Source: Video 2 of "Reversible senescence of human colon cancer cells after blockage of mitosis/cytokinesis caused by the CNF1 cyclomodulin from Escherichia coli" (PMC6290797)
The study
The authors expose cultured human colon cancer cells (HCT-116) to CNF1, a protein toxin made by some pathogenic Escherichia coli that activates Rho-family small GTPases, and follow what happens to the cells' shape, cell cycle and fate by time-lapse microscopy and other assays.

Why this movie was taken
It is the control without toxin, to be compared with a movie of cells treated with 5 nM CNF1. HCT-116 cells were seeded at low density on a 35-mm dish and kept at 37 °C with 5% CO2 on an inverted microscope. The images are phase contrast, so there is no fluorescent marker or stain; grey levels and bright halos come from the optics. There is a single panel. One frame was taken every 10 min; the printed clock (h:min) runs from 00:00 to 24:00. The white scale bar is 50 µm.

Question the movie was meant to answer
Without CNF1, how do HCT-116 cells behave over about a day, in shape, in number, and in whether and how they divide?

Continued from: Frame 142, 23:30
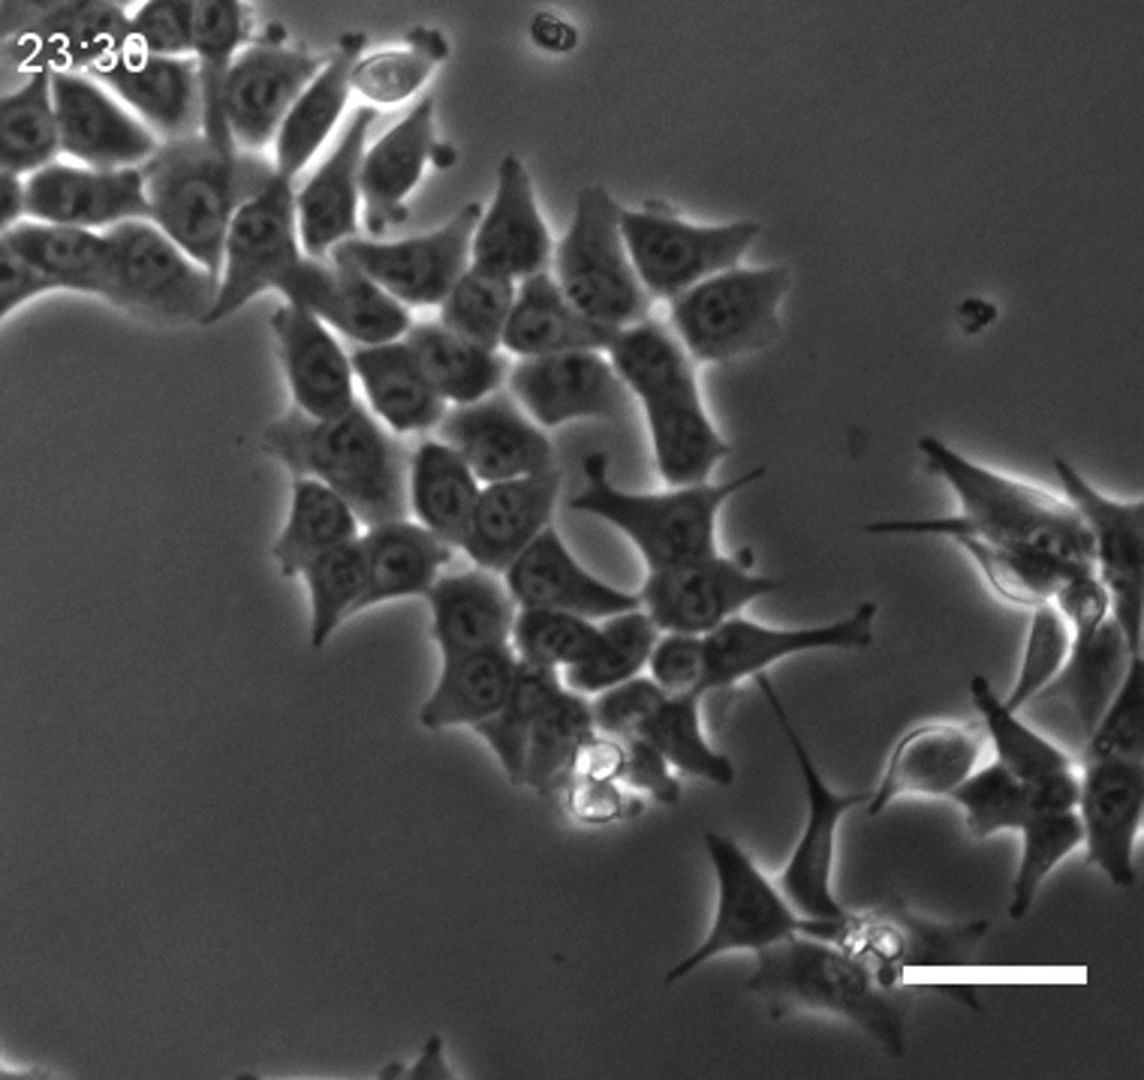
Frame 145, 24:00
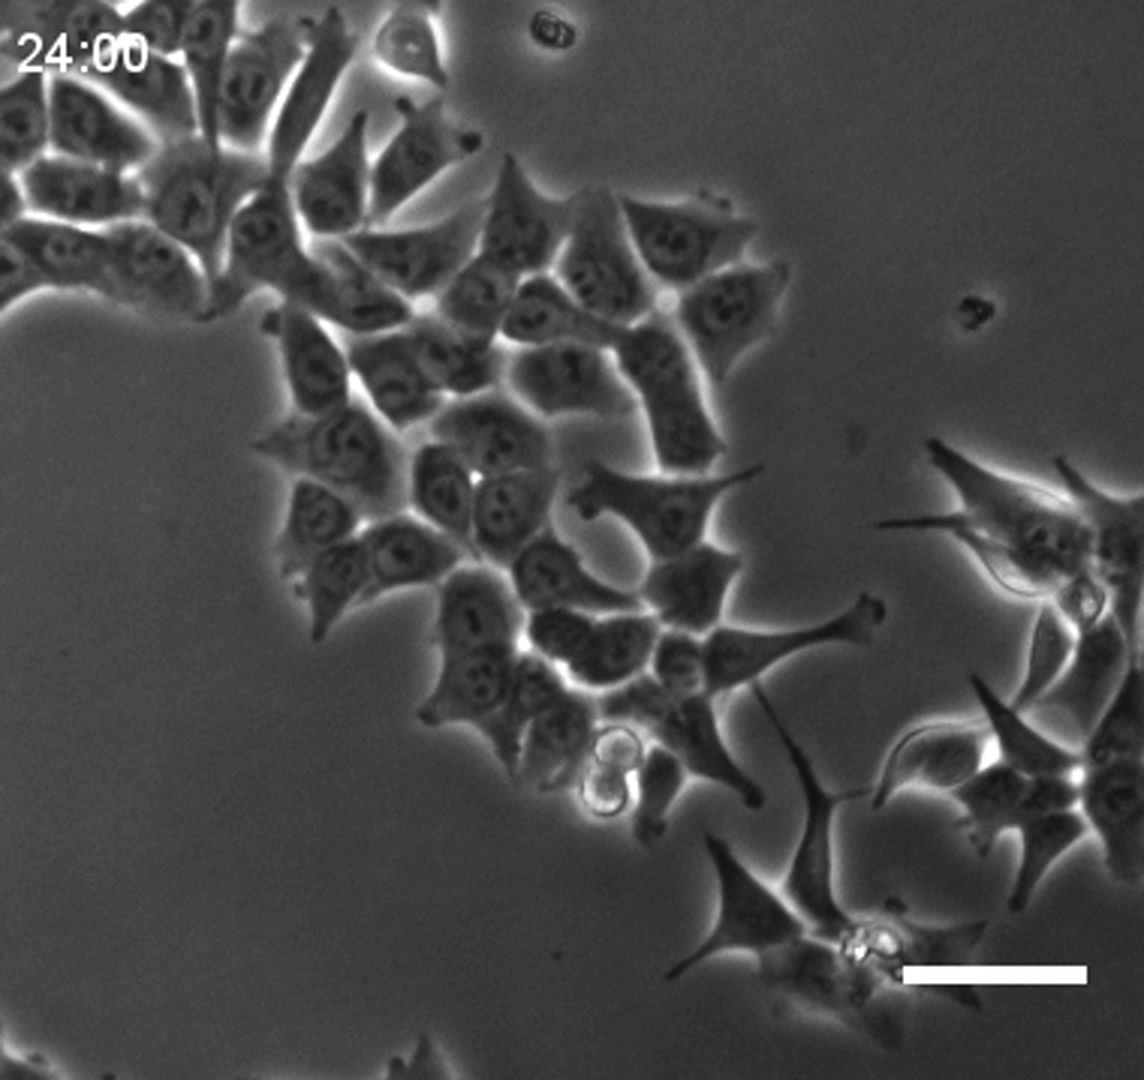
The HCT-116 culture ends its day still dividing and migrating. At the cluster's bottom, the newest daughters stay two rounded bodies, their outlines less blazing by 24:00 but still not flat, while the pair born there earlier spreads, one daughter drawing out a long foot, probably through Rac-driven protrusion and new adhesions. The bright upper-left cell pulls away from its neighbours, rounds by 23:50 and regains tapered tips by 24:00 without dividing, which favours detachment and crawling over mitosis. The thickened spindle-chain cell also remains attached and undivided. The arm across the main gap bends its ruffled tip downward but does not seal the gap.

Over 24 h, scattered islands have grown into large, partly joined groups, with free substrate still around them, so the culture is not yet confluent. Cells round, cleave into two and re-spread, mostly with one visible nucleus per daughter, though overlap hides some. Death is rare, with one clear apoptotic candidate. Cycling Rho GTPases presumably permit this repeated rounding, cytokinesis and re-attachment, the baseline against which CNF1's effects can be judged.

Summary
HCT-116 cells alternate between gripping the dish in interphase and loosening that grip to divide. From other work, mitotic rounding uses a RhoA-stiffened cortex, a RhoA-driven ring separates the daughters, and Rac-driven protrusion with integrin adhesion spreads them again. The movie shows the shape changes but not GTPase activity.

Small islands begin a burst of divisions by 00:30, and the four-cell spindle group becomes about eight flat cells by 05:40. Scattered divisions follow elsewhere while much of the central cluster stays in interphase until about 14:40. A second burst there, from about 16:30 to 18:40, accompanies a widening gap, and its daughters are attached again by 19:20. Divisions in the cluster resume by 20:20, and two daughters are still rounded at 24:00. Cells typically go from a full sphere to two bodies in about 20 to 30 min, but re-spreading takes from about 20 min to hours. One cell becomes granular and beaded from about 12:00 and never recovers, probably by apoptosis.

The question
Without CNF1, cells keep changing between flat polygonal or spindle shapes and brief mitotic spheres. By rough count, visible cells rise from about 40 to about 75, close to one doubling, although some are cut by or cross the field edges. They divide repeatedly, normally into two daughters that separate and re-spread, mostly with one visible nucleus each. I saw no clear failed cytokinesis or lasting giant cell. The movie answers clearly for shape, growth and division, with 00:00, 09:40, 17:10, 19:20 and 24:00 the key frames. It answers only partly for exact division rate and nuclear number, because overlap hides cells and DNA is unlabelled. In the companion CNF1 movie many cells are large and flat with two or more visible nuclei by 36 to 48 h, a form not clearly seen here, although that movie runs a day longer.

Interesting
1. Mitoses cluster in neighbouring cells, about 15–17 h apart in the central group. Relatives may inherit similar cycle lengths, as in human cancer cell lineages whose cycle durations correlate up to second cousins (PMC7018508), or neighbours may share signals. I am confident of the clustering, less of its cause. Lineage tracking with a FUCCI cell-cycle reporter, compared against mixed unrelated cells, would test this.

2. Sisters can re-spread at very different times: one born by 00:50 stayed rounded until about 04:20, and another born by 04:30 stayed round until about 07:00. Lying on a neighbour may deny a daughter substrate, or sisters may inherit unequal adhesions. The delay is clear; the reason is a guess. Paxillin imaging of dividing cells on adhesive micropatterns, isolated or crowded, could separate these.

3. Mitotic rounding breaks contacts and opens gaps (15:40–17:10), yet daughters can rebuild a lost bridge (21:00–22:10). Division may thus remodel islands through the balance of tension and adhesion. I am fairly sure of the opening, less of the mechanism. E-cadherin imaging with laser cuts to neighbouring junctions would test it.

